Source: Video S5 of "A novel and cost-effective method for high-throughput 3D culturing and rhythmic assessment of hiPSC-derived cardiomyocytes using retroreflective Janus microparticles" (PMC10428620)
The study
The authors grow cardiomyocytes derived from human induced pluripotent stem cells as monolayers or as spheroids on two kinds of plate, and test whether light-reflecting particles attached to the cells can be used to assess their beating rhythm.

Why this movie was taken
It is the processed ("after analysis") version of a recording from spheroids formed in AggreWell 400 microwells, the comparison 3D platform; rhythm was assessed after 8 days of culture. No drug is mentioned for this recording. The bright signal is white light returned by retroreflective Janus microparticles: 1.5 µm silica beads, half coated with metal carrying anti-connexin 43 antibody to bind the cell surface. Position and brightness of the spots are the readout; the cells themselves are not labelled. Single panel, greyscale on black. The methods give a 20× objective and 10 frames per second for 1 min, but the timing of this 212-frame file is not stated. No clock or scale bar is visible in the first and last frames.

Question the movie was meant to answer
Do the particle signals change in position or brightness over time, and if so, with what timing and how alike across particles?

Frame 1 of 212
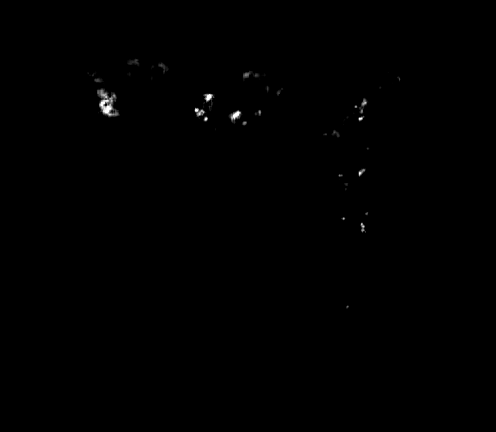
This culture is a packed ball of human iPSC-derived cardiomyocytes, eight days old. Such cells typically fire spontaneously: each action potential opens L-type calcium channels, triggers calcium release from the sarcoplasmic reticulum and lets myosin shorten the sarcomeres, and pumping the calcium away relaxes the cell. Connexin 43 gap junctions pass current between neighbours, so a well-coupled spheroid should contract almost as one. The same protein anchors the Janus particles here, which should make each one a passenger on the cell surface. A beat should shift it, and tilting its metal cap or moving it out of focus should also change its brightness. The test is whether these changes recur, and whether distant particles share their timing.

In this frame the surface is sampled only in patches. The unprocessed version of this recording shows one main spheroid at the bottom of a pyramidal microwell, a smaller cell mass beside it and rounded loose cells around the edge. The middle clusters sit on the spheroid's upper margin. The inner spots of the far column lie on its adjoining margin, while the largest cluster and the top of that column lie along the well's corner ridges. The dim arcs are probably bright rims of loose cells rather than particles. The spheroid fills much of the dark expanse. One frame cannot show whether the tissue is contracted, relaxed or quiescent, so this serves as the positional reference.

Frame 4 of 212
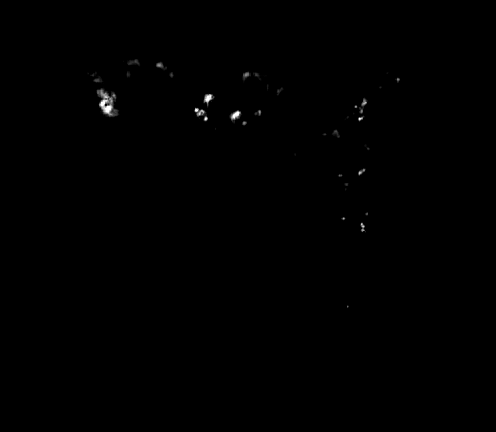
The spheroid shows no contraction over these few frames: the bright cluster, trio and companion on its upper margin hold position. What changes is local. The particle cluster just above the trio rounds up and then turns irregular again with a short tail. At the lower edge of the largest cluster, a projecting part draws in and dims by the third frame, then partly extends again, but the main body stays put. One dim arc, apparently the rim of a loose rounded cell, becomes a compact, brighter spot. The far column barely changes.

A beat passing through well-coupled tissue should carry neighbouring particles together. This patchiness instead suggests that some particles are rocking or moving through focus, probably because they are loosely tethered. The largest cluster, which lies along a ridge of the microwell, would be a poor reporter of contraction in any case. At 10 frames per second this interval would be only about 0.3 s, so it could fall between beats. It gives no evidence of rhythm yet, nor of a quiescent spheroid.

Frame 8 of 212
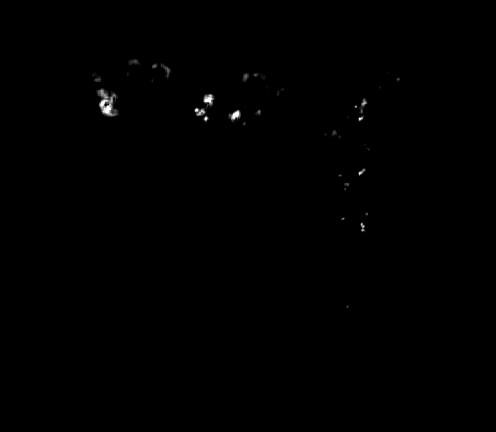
The spheroid now gives its first candidate beat: particles on two of its margins move together, then return. Between frames 4 and 5 the bright cluster on the upper margin jumps toward the trio and inward, its companion follows, and the trio shifts by about a quarter as much. By frames 7 to 8 they are nearly back. The spot just below the bright cluster vanishes at the jump and faintly returns by frame 8, as expected if the surface tilted it or carried it out of focus. A quick displacement with slower recovery fits a twitch, with relaxation following calcium removal, but a single excursion cannot establish rhythm.

The movement is not confined to that patch. On the adjoining margin the isolated far-column particle almost disappears at frame 5 and is displaced inward at frame 6, when two other inner spots of that column also shift. The largest cluster and the outer part of the column stay put, but these lie along or close to the well walls, so their stillness says little about the tissue. Loose tethering alone now explains the upper-margin motion less well.

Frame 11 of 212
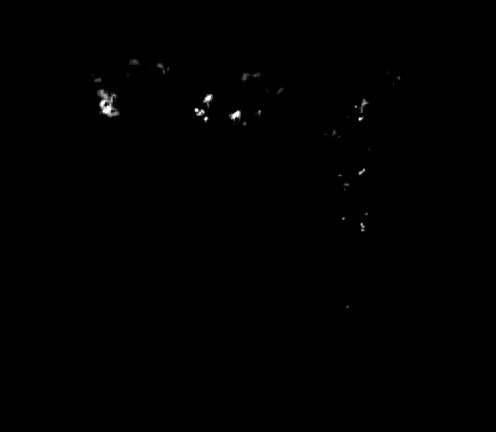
The spheroid margin that gave the candidate beat now looks mechanically at rest. The bright cluster and its companion hold close to their recovered positions, and the spot below brightens further, as expected if relaxation is bringing it back into focus or alignment. The tissue there shows no second twitch.

Other bright structures keep changing without the beating margin. Between frames 8 and 9 the cluster above the trio goes from rounded to irregular, with a long tail that then shortens, while the largest cluster's lower edge spreads outward. They resemble the changes seen around frames 3 to 4, but two such resemblances do not make a rhythm, and the trio beside them barely moves. The rim of one loose cell also changes shape, turning compact around frame 10. These changes fit particles rocking or passing through focus, and a loose cell changing its reflection, better than a second contraction.

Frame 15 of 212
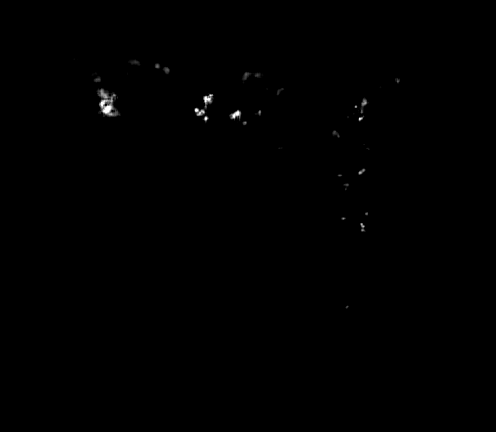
The spheroid margin that gave the candidate beat stays mechanically quiet, so if the jump around frame 5 was a twitch, the next has not come within ten frames. At 10 frames per second that would be about 1 s, still compatible with the slow spontaneous pacing known from hiPSC-cardiomyocyte spheroids (0.33 to 1.26 Hz in one study, PMC12900431). The bright cluster and its companion hold their places, as do the trio and the lower far column.

The cluster above the trio does not repeat its earlier sequence: it grows a second tail by frames 12 to 13, then keeps one. The largest cluster's lower edge flattens and spreads slightly at frame 13 without a clear retraction beforehand. The rim of one loose rounded cell alternates between tailed and separated bright spots, ending as two. With anchored neighbours still, these are probably particles rocking or changing focus, and a loose cell turning in the light, rather than shared contraction.

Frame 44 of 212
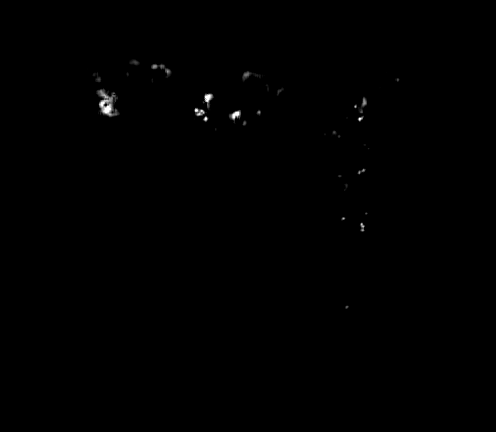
The candidate beat has now recurred twice, so the spheroid is contracting repeatedly. At frames 18 to 19 and again at 32 to 33 the bright cluster jumps in the same direction, toward the trio and inward. Its companion moves with it, the trio follows slightly and the spot below disappears. Each time the cluster is nearly home about two frames later, with a small remainder still to go, and the spot returns faintly. The same direction, fast onset and slower return suggest a stereotyped twitch followed by relaxation. The isolated far-column particle on the adjoining margin dims and shifts inward in both beats, with its largest displacement at frames 19 and 33, suggesting electrical or mechanical coupling across the spheroid.

Beats near frames 5, 18 to 19 and 32 are 13 to 14 frames apart, about 1.35 s if 10 frames per second applies. No further jump appears by frame 44, where anchored particles sit almost as at frame 15, so the tissue relaxes without lasting shortening. The uppermost cluster's tail still comes and goes outside the twitch, supporting rocking or focus changes.

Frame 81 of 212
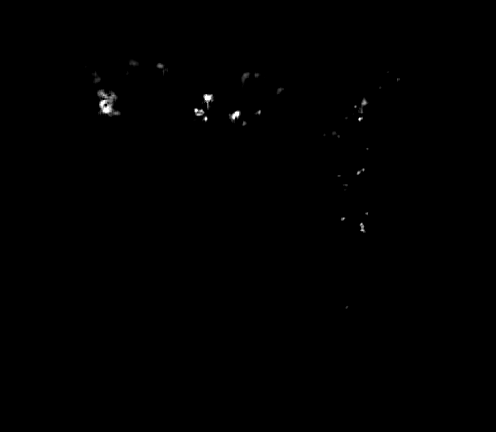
The spheroid keeps beating, with twitches at frames 45 to 46, 58 to 59 and 71 to 72. In each, the bright cluster moves toward the trio and inward, its companion and, slightly, the trio follow, and the spot below vanishes. The last is clearest in sequence: rest at 69, moving at 71, greatest displacement at 72, as large as at frame 32, and almost home by 74. The spot below regains brightness more gradually, through about frame 79, so the surface's tilt or height may settle last.

Every cycle now contains its beat, each about 13 frames after the one before. At 10 frames per second that is roughly 45 beats per minute, and its regularity fits one stable pacemaker.

The isolated far-column particle shifts at frame 72 but hardly at 71, perhaps reflecting delayed activation of the adjoining margin or passive pulling. The anchored particles at frame 81 lie within a small fraction of the beat's excursion of their frame-44 positions, indicating relaxation without lasting shortening.

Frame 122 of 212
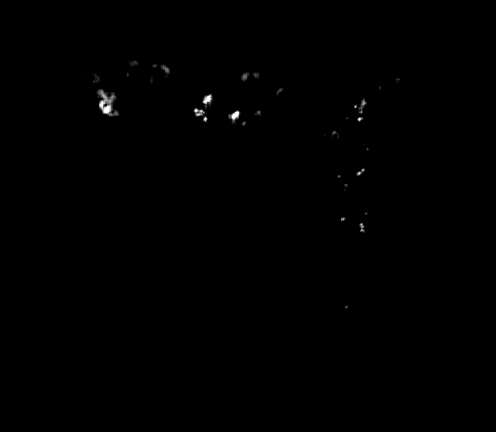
The spheroid is still twitching in the same way and at the same pace, at frames 85 to 86, 98 to 99 and 112 to 113. The upper margin is at rest at frame 111. At 112 its bright cluster and companion have shifted in the familiar direction and the spot below has vanished; by 115 the cluster is nearly home and the spot is back, consistent with brief shortening followed by relaxation.

The intervals stay between about 13 and 14 frames. The particles show no extra excursion between beats, arguing against a rate twice as fast. Such regularity probably reflects stable automaticity.

The isolated far-column particle shifts inward in every one of these beats, supporting coupling across the spheroid, and it reaches its greatest displacement at 113, a frame after the bright cluster. The uppermost cluster is rounded then too, but it also rounds up between beats, so contraction need not be the cause. At frame 122 the resting particles and the microwell's ridges have all crept slightly the same way since the start. That is probably sample drift, not lasting shortening.

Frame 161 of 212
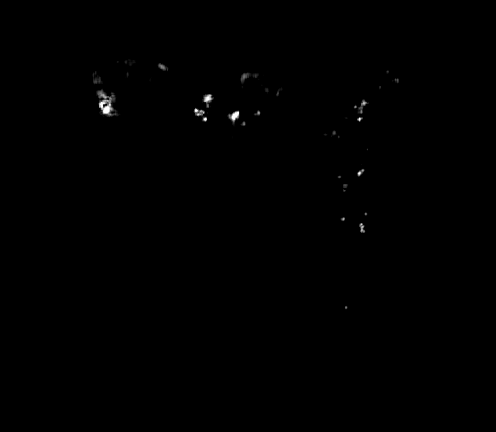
The spheroid is still beating with the same twitch, and its timing is steady: consecutive beats fall at frames 125 to 126, 139 to 140 and 152 to 153. The last begins between 151 and 152, when the bright cluster jumps toward the trio and inward and the spot below vanishes, and the displacement peaks at 153. The cluster is nearly home by 154, but the spot returns only faintly at 156 and strengthens towards 161, again suggesting that surface tilt or height settles last. No second twitch falls within the cycle.

The isolated far-column particle has hardly moved at 152 but is clearly displaced at 153 and 154, supporting the lag suspected near frame 72. At 10 frames per second a delay of up to one frame, 0.1 s or less, could come from slow conduction through weakly coupled tissue, or from the adjoining margin being pulled passively as the spheroid shortens.

The uppermost cluster changes shape throughout the cycle, favouring rocking over contraction. Anchored particles lie slightly displaced from their frame-122 positions, in step with the slow drift of the well, so the tissue still relaxes without lasting shortening.

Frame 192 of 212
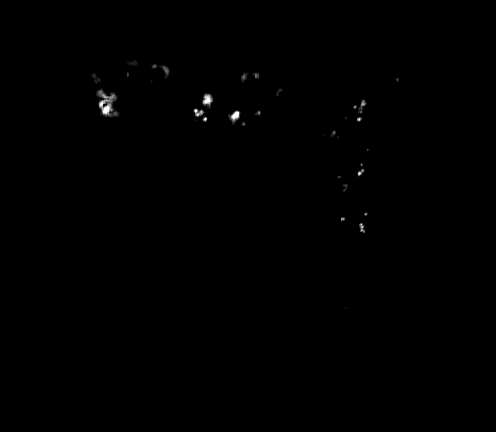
The spheroid keeps its rhythm late in the recording, beating at frames 166 to 167 and 180 to 181, just under 14 frames apart. The upper margin is near rest at frame 178, contracts by 180, when the bright cluster has jumped toward the trio and inward, and is still partly displaced at 181. The cluster is nearly home by 182, and the spot below it is faintly back by 183. No second beat follows by 192, just before the next is due, which supports stable pacing.

The isolated far-column particle dims and begins to shift at 166 and 180, while the bright cluster is already near full displacement, and reaches its own maximum at 167 and 181. Its response therefore begins with tilt or a focus change, but its position also lags, as it did in earlier beats. The lag is probably not just a brightness effect, although passive pulling remains as likely as late activation.

The anchored clusters lie close to their frame-161 positions, so the tissue still relaxes without lasting shortening. Several dim spots have faded or reappeared, and the uppermost cluster changes shape between beats, probably through changing orientation or focus.

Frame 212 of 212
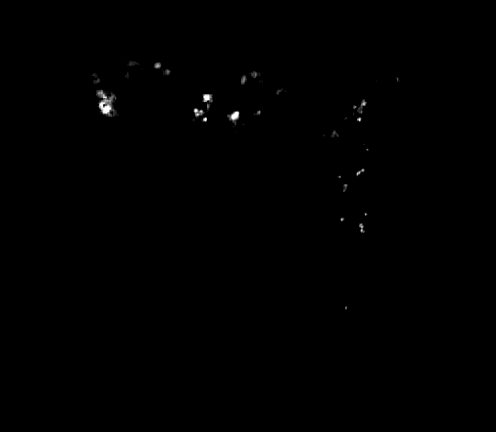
The spheroid beats twice more, at frames 193 to 195 and 207 to 208. At 193 the bright cluster is already on its way, and at 194 it reaches full displacement. The upper margin is then at rest through 205. At 207 the cluster and its companion have shifted in the usual direction, the trio follows slightly and the spot below is gone. The cluster is nearly home by 209.

That spot is fainter at 198 than at 192, then strengthens through 205, the slow recovery seen after earlier twitches. It is barely visible at 212, so the recording ends during recovery. The spheroid has now beaten once in every cycle of 13 to 14 frames, roughly 45 per minute if 10 frames per second applies.

The isolated far-column particle dims at 207 and reaches its greatest displacement at 208, again just after the bright cluster, before recovering by 209 to 210. The particles on both margins therefore share one rhythm with a small delay. The largest cluster stays put, but it lies on the well's ridge, so it argues against shaking of the whole field rather than against a whole-spheroid beat. Only the margins carry bright particles, so the spheroid's interior is not reported.

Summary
The spheroid beats on its own, and Cx43-bound Janus particles ride on its surface. Cardiomyocyte action potentials are known to trigger calcium release and sarcomere shortening; here only the mechanical result is visible. The unprocessed version of this recording shows one main spheroid in its microwell. In each beat the bright cluster on its upper margin jumps toward the neighbouring trio and inward, a companion follows, and the spot below disappears. The cluster is nearly back two to three frames after onset, consistent with relaxation, though the last tenth or so of its return creeps over the rest of the cycle.

There are 16 beats, near frames 5, 18, 32, 45, 58, 72, 85, 99, 112, 126, 139, 152, 166, 180, 194 and 207. The interval averages 13.5 frames and perhaps lengthens slightly, from about 13.3 to 13.6. That is about 1.35 s, or 45 beats per minute, at 10 frames per second. If the 212 frames instead span the full minute, the rate would be about 16 per minute. Other hiPSC-cardiomyocyte spheroids beat at 0.33 to 1.26 Hz, or 20 to 76 per minute (PMC12900431), which weakly favours the faster reading.

The whole field, including the microwell's ridges, creeps slowly in one direction from the start. This is sample drift, not lasting shortening.

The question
The movie answers this well for timing. Position and brightness change together once in each of 16 cycles, with intervals varying by about half a frame either way, close to the sampling limit. Particles that appear to sit on the spheroid share the rhythm: the bright cluster moves farthest, its companion somewhat less, the trio about a quarter to a third as far, and the isolated far-column particle and two neighbours on the adjoining margin move inward in the same beats. In the unprocessed recording the tissue on the opposite, lower side shifts weakly the other way, so this looks like contraction rather than sliding. The largest cluster and the outer far-column particles do not move with the beat, but they lie on or near the well walls and so show that the field is not shaking; they do not show a silent part of the spheroid. Absolute rate remains uncertain because the file's timing is not stated.

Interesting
1. The isolated far-column particle lags the bright cluster by about 0.6 frame, in the same sense in all 16 beats (for example frames 71–73, 152–154 and 180–181). That is about 0.06 s at 10 frames per second. The two neighbours on that margin tend to lag too, less consistently. The delay is fairly secure; its cause, slow conduction or passive pulling, is not. Faster imaging with a calcium or voltage dye, with and without a myosin inhibitor, would separate them.

2. The spot below the beating cluster regains brightness over several frames (frames 74–79, 154–161 and 197–205). In the unprocessed recording it recovers about four-fifths of its resting brightness within two frames of the peak, so the analysis cutoff exaggerates the delay. The slow remainder accompanies the cluster's own creep home, perhaps viscoelastic recoil. Confidence is moderate. Volumetric imaging of the surface, or beads that reflect equally from every angle, could test it.

3. The cluster above the trio changes shape irregularly while the beating margin is at rest, with no clear tie to the rhythm or to the largest cluster. Loose tethering, rotation or focus changes are likely. The dim arcs are apparently rims of loose rounded cells that pass the analysis cutoff; the one nearest the beating cluster is partly carried by the beat, so not every spot in the readout is a bound particle. Control-antibody particles and myosin inhibition would show whether binding or contraction matters.

